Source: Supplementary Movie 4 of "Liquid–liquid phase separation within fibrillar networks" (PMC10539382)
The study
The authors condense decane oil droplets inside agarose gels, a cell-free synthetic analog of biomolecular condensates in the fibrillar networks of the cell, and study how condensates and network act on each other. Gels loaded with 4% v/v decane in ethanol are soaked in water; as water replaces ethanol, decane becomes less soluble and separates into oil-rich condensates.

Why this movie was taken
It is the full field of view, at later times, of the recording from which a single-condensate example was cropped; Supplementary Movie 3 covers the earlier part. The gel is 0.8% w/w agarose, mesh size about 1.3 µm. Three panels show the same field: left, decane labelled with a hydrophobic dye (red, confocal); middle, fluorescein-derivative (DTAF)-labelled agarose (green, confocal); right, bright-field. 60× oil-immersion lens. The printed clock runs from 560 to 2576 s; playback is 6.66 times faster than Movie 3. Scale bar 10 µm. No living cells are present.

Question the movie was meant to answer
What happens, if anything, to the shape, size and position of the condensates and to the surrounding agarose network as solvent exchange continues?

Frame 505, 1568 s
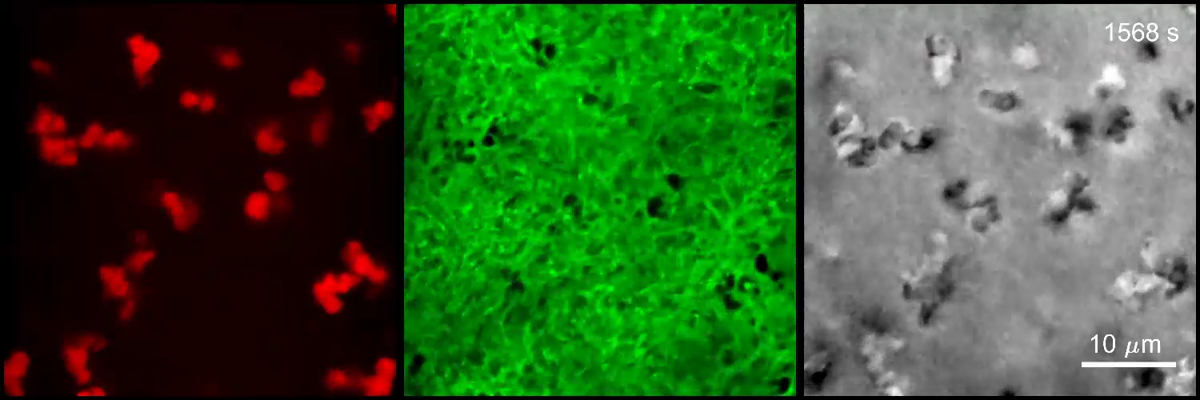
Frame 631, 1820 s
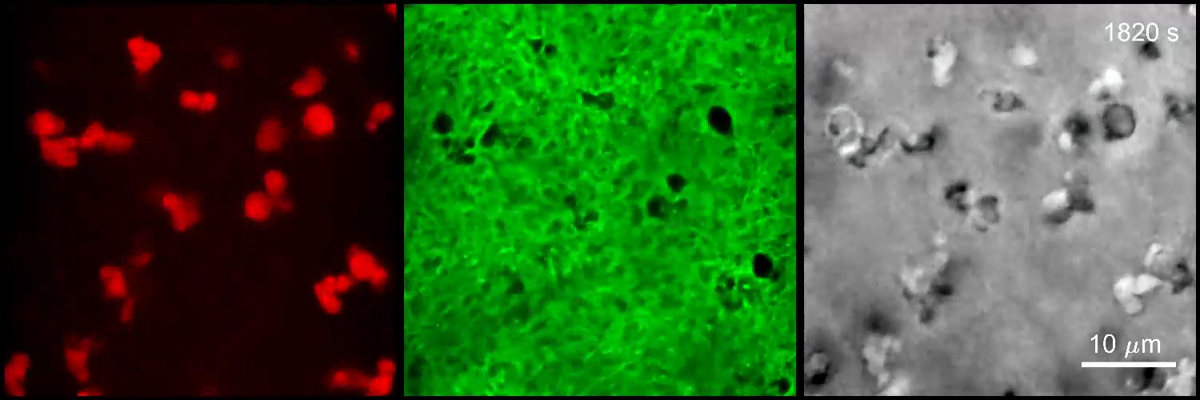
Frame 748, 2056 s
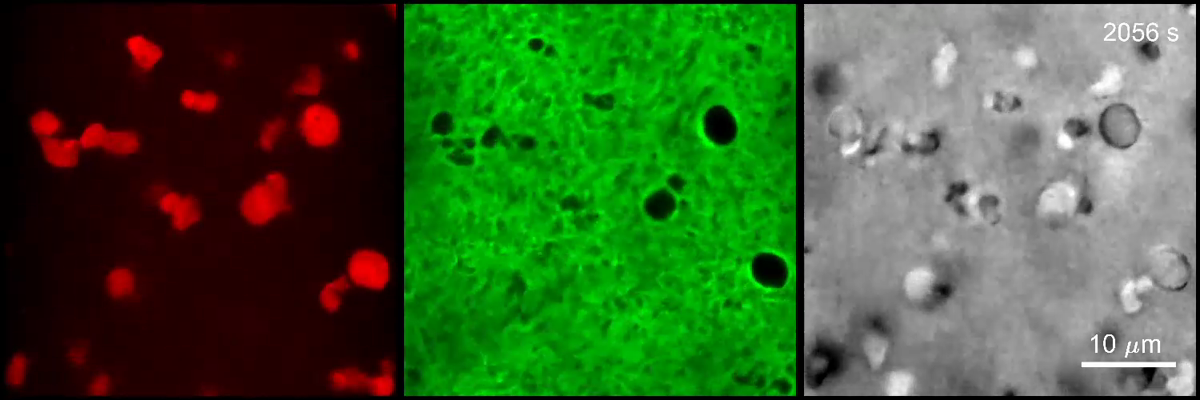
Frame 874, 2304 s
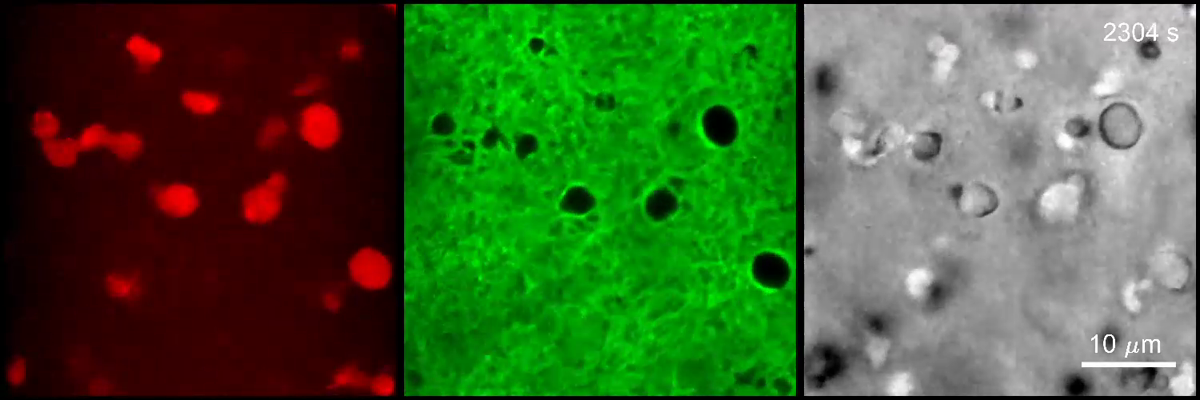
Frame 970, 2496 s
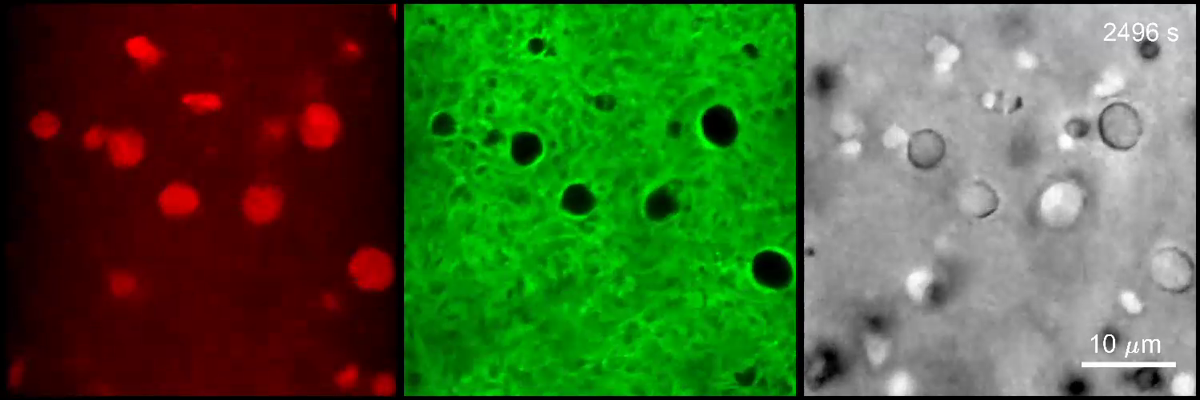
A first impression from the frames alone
Delayed yielding: after about 1100 s of near stasis, pinned condensates snap one by one into round, fibre-excluding drops. Seen: bodies keep lobed, pore-scale outlines from 560 s to about 1600 s. From about 1700 s individual ones round in steps, several within 4–12 s, at times spread over roughly 700 s, and each gains a matching agarose-free hole. Established: a micrometre-sized free decane drop should round almost instantly, so the mesh must hold it. Inference: each body has its own yield threshold, set by the local strands and crossed as interfacial tension rises. Slow fatigue or creep of agarose under constant load would give the same delay and is not excluded. The two make different predictions: a threshold follows solvent composition, fatigue follows waiting time.

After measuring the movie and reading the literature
Trapped oil blobs break gel, turn round late
Oil blobs held in irregular shapes by a fibre gel change little for about 20 minutes, and then six of the seven we followed opened rounded holes in the gel at different times, an event the source paper already shows and explains.

The test that would decide the cause, holding the solvent fixed and waiting, cannot be done with these movies. Time and interfacial tension rise together, so the trigger is inferred.

What is seen is solid. Oil threaded through a fibre gel cannot round up while strands lie across it. Six of seven bodies followed here opened agarose holes after 1700 s, each with a step larger than any in nine control windows; all six holes ended near-round, circularity 0.90-0.94. The far-left case is marginal. The seventh body rounded in bright-field but left the confocal plane. Bright-field change is nearly absent from 660 to 1560 s and peaks at 1960-2060 s. For the upper-right, lower-right and central bodies, frame-by-frame views show shape and hole changing together, which argues against ready-made drops drifting in.

The first reader's wording needs trimming. Four of six main steps took roughly 8-16 s; the other two took a minute or more, and at least four bodies rounded in stages. The quiet period is not static: slow change starts near 950 s, and three bodies give pre-1560 s steps of 0.88-1.63 um2 that look like measurement flicker. Gel texture drifts slowly.

Elsewhere, one of two independent recordings repeats the step: Movie 10, at 152 and 632 s. Movie 11 shows a strand breaking by eye, but no step in hole area. Movie 2 is the same recording. Movie 3, before 560 s, shows no rounding.

A tension-driven fracture threshold fits best. The authors' diffusion estimate places the cascade at about 14-16.4 mN/m, between their 0.8% surfactant samples that stay mostly lobed at 9.7 and turn mostly round at 17.6. Against this, modelled tension rises only about 15% during the cascade, it stays just under their quoted critical 17 mN/m, and one strand in their Fig. 3 stretches for about 25 s before failing. Creep could therefore set the timing; delayed failure is known in gels. I measured no individual strand break in Movie 4.

The phenomenon is already in the source paper, which I opened: late rounding, rising tension, fibril fracture, multistep growth and, as a hypothesis for 2.0% gel, heterogeneous local strength. Its Fig. 1b5-6 is the lower-right body of this field. What remains is the spread of yield times among six bodies in one recording, which I did not find plotted.

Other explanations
1. Creep or fatigue as the main cause: about 20%.
For: slow change from about 950 s; only a 12-15% modelled tension rise during the cascade; about 25 s of elongation before fracture in Fig. 3c; delayed failure is known in gels and fibre networks.
Against: 0.8% samples at 9.7 mN/m stay mostly lobed, though I found no stated waiting time, so this is weak.

2. Ready-made round drops drifting into the plane: below 3% for the upper-right, lower-right and central bodies.
Against: bright-field shows the shape change in place; green-panel lateral shift is at most 0.6 px.
Partly for: gel texture correlation with the start falls from 0.92 to 0.2-0.3, so plane or gel does shift slowly; the upper-right body is nearly absent in red at first; the lower-left body leaves the plane. The other bodies were not montaged frame by frame.

3. New oil condensing: about 2%. The authors' total area stops rising by about 500 s (Fig. 1d).

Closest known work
Nearest: the source paper PMC10539382 (opened). Same recording, event and mechanism. Left as new: only the yield times of six bodies in one field.

PMC10933735 (opened at keyword passages): model of creep and delayed failure of gels and fibrous materials, citing experimental precedents. Same: delayed irreversible failure, with activated breakage below threshold. Different: imposed bulk stress, no droplets.

PMC12776658 (search result only, not opened): theory of phase separation in non-local elastic networks; the listed opening does not mention fracture timing.

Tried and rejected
- Control windows: 9 drop-free or nearly drop-free positions gave no step above 0.75 um2. One of them (250,110) overlaps a small condensate and gave that 0.75.
- Pre-1560 s steps of 0.88-1.63 um2 in three bodies went against a clean quiet period; the traces show threshold flicker plus slow growth.
- Lateral drift rejected from the green panel. Late bright-field shifts up to 8 px come with registration error; I attribute them to changed objects.
- Saturation: at most 0.07% of red pixels at sampled times; red background rises 18 to 77 late, so late red areas are unreliable.
- Movie 11 hole area: no step; the threshold merges both lobes, so this negative is uninformative.
- Separating threshold from fatigue by timing: not possible here.

